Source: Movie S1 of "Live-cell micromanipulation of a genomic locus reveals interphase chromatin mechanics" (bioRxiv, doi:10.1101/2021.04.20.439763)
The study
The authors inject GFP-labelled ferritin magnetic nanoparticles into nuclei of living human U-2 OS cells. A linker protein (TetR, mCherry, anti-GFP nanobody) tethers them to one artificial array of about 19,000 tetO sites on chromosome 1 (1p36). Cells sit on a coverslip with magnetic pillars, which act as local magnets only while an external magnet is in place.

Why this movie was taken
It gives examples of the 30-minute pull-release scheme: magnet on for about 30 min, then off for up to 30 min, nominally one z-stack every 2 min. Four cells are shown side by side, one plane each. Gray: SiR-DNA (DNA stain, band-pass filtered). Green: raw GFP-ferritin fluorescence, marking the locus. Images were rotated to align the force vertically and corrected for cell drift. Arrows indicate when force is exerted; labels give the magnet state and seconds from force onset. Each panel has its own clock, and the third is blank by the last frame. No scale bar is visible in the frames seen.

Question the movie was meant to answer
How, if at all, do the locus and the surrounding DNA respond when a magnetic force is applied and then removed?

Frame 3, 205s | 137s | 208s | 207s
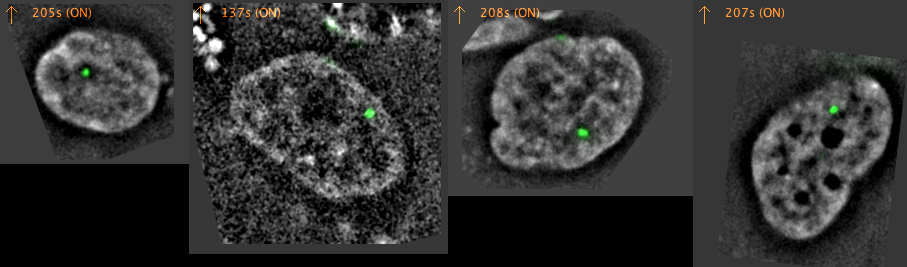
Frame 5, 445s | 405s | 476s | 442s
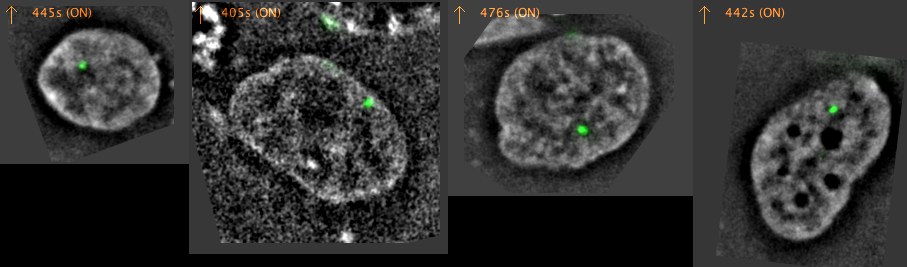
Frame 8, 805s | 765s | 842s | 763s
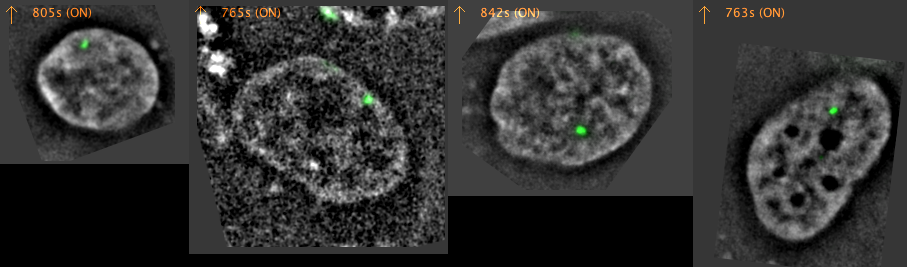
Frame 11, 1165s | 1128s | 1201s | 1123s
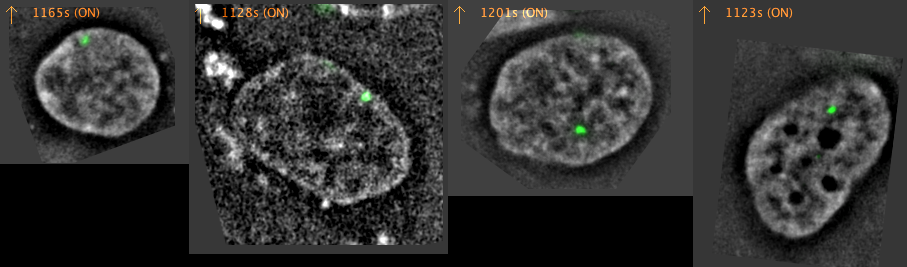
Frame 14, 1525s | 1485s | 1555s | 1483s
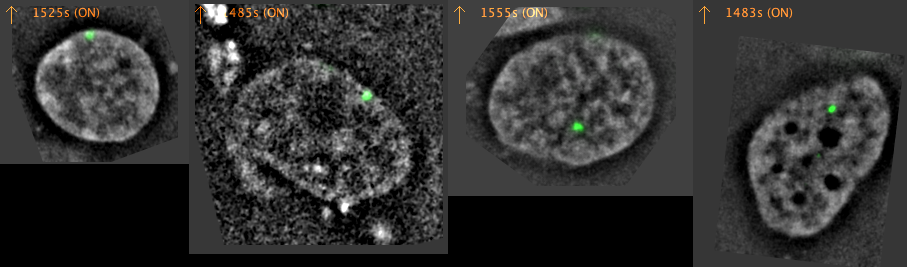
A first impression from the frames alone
The rim patch of GFP-ferritin slides sideways along the nuclear edge during the pull. Frames: the patch is present by 88 s and does not stay put. By 1555-1676 s it has shifted along the rim by roughly a fifth of the nucleus's width, with a noticeable part of the shift between 1201 and 1320 s. The locus on the opposite side does not follow; it shifts slightly the other way and makes its small late step between 1320 and 1436 s. The patch almost vanishes after release. Inference: the particles may be mobile along the inside of the envelope and track the point of highest magnetic pull, so the patch could act as an internal compass showing that the nucleus moved or turned relative to its pillar in the drift-corrected view. Slight nuclear rotation, or particles lying outside the envelope, are alternatives.

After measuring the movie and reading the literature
Pulled particles hold position while the nucleus turns
In one cell, magnetic particles pulled to the edge of the nucleus seem to slide along it, mostly because the nucleus was turning and moving while they stayed nearly in place sideways relative to the coverslip.

When the magnet is on, some GFP-ferritin in the third cell gathers at the nuclear edge facing the pull. It is absent before force, present by 88 s, and loses two thirds of its signal by the first image after release, while the locus keeps about 90%. The first reader is right that it slides: 38 px, about 24% of the nuclear width, with 10 px between 1201 and 1320 s; the number holds for every threshold tried. This is one cell of four.

The main reason is the frame of reference. The movie holds the nucleus still. Two measurements show it turning clockwise by 15-17 degrees, and chromatin beside the patch moves 22-28 px the same way. So more than half of the slide is shared with the nucleus, and the opposite drift of the locus fits the same turn.

The oblique image borders record the correction. They shift 41 px right and 18 px up without rotating. The neighbouring nucleus moves nearly with them through frame 15, so they are a fair proxy for the coverslip. In those coordinates the patch keeps its lateral position to about 3 px, while departing from rim chromatin by 9 px RMS.

Three results limit this. Until frame 11 the patch lay between "glued to chromatin" and "fixed to the coverslip", then jumped as a right-hand shoulder became the main peak. Step correlations do not separate the two models. After release the faint remnant kept moving right by 13 px, as chromatin (9-10 px) and border (10 px) did, so the release gives no support to force-held tracking. The pillar is not in view, so following the pull direction is untested.

One widefield plane does not resolve the side of the envelope, since GFP straddles the DNA edge. The patch did stay on the rim as the nucleus backed away, with separate GFP farther out; panel 2 looks similar. I lean to inside, weakly.

Panel 2 has a rim patch but little drift and no slide, so it neither supports nor refutes. Movie S2 cannot test it, its green being synthetic.

The paper counts free particles, but I found no patch, slide or rotation in the text read or in Figs 1, 2, S1-S4 and S6. Reversible gathering of injected magnetoferritin is known (PMC8471295). What is left is modest: one example in which loose particles betray a nuclear turn that drift correction hides. The deposited stacks with the pillar would settle it.

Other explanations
1. Patch glued to peripheral chromatin, slide wholly rotation: explains 22-28.5 of 38 px, not the 10 px step while chromatin moved 1-2 px. For it: frames 2-6 differ from chromatin by only 2-3 px, and the remnant after release moves much as chromatin does. About 20%.
2. Particles outside the envelope, trapped at the nuclear surface: fits lateral fixity; following the retreating rim argues against free outside particles only. About 40%.
3. Fixed debris or pillar glow: against it, absence before force, loss after release, and about 15 px radial motion with the nucleus in border coordinates.
4. Time-varying rotation of the displayed image: border slopes do not change.
5. Focus or plane change: may explain broadening (peak 66 to 26), not a directed shift; single plane, so not excluded as a contributor.
6. Active transport along the envelope: unnecessary, not tested.

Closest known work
Nearest opened: PMC8471295. Microinjected magnetoferritin is attracted by a magnetic tip (2.2 min) and redistributes after removal (3.1 min); it cites similar earlier work. Same: reversible gathering of loose magnetoferritin in living cells. Different: no nuclear rim or rotation in the passages read. Left as new: a rim patch that moves past rim chromatin while the nucleus turns, in one cell.
10.1101/2021.04.20.439763 (opened): source, patch not discussed.
PMC9965334 and PMC8946034: not opened, seen in a check only. Searches 20, 21, 25, 26, 31, 32, 35 (titles and abstracts) gave nothing closer.

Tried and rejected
First footprint segmentation failed for frames 4-10, replaced by fixed-slope border fits. Movie S2 pillar phase correlation gave an impossible -91 px and was not used. Panel 4 haze too broad and clipped. Nuclear haze depletion at the display floor. Outer GFP patch usable only in frames 2-6: +13 px against border +15.6, but chromatin is also +12.5, so it does not discriminate. Post-release remnant: moves on with the frame, against force-held tracking, too faint to decide.
Inference only: if panel 3 is cell 7 of Table S1 (guess from its late step), 0.41 pN/2840 = 0.14 fN per particle, kT/F about 29 um, so single free particles should not form a roughly 2 um patch; aggregates or trapping are likelier. Scale of 0.13 um/px assumed.

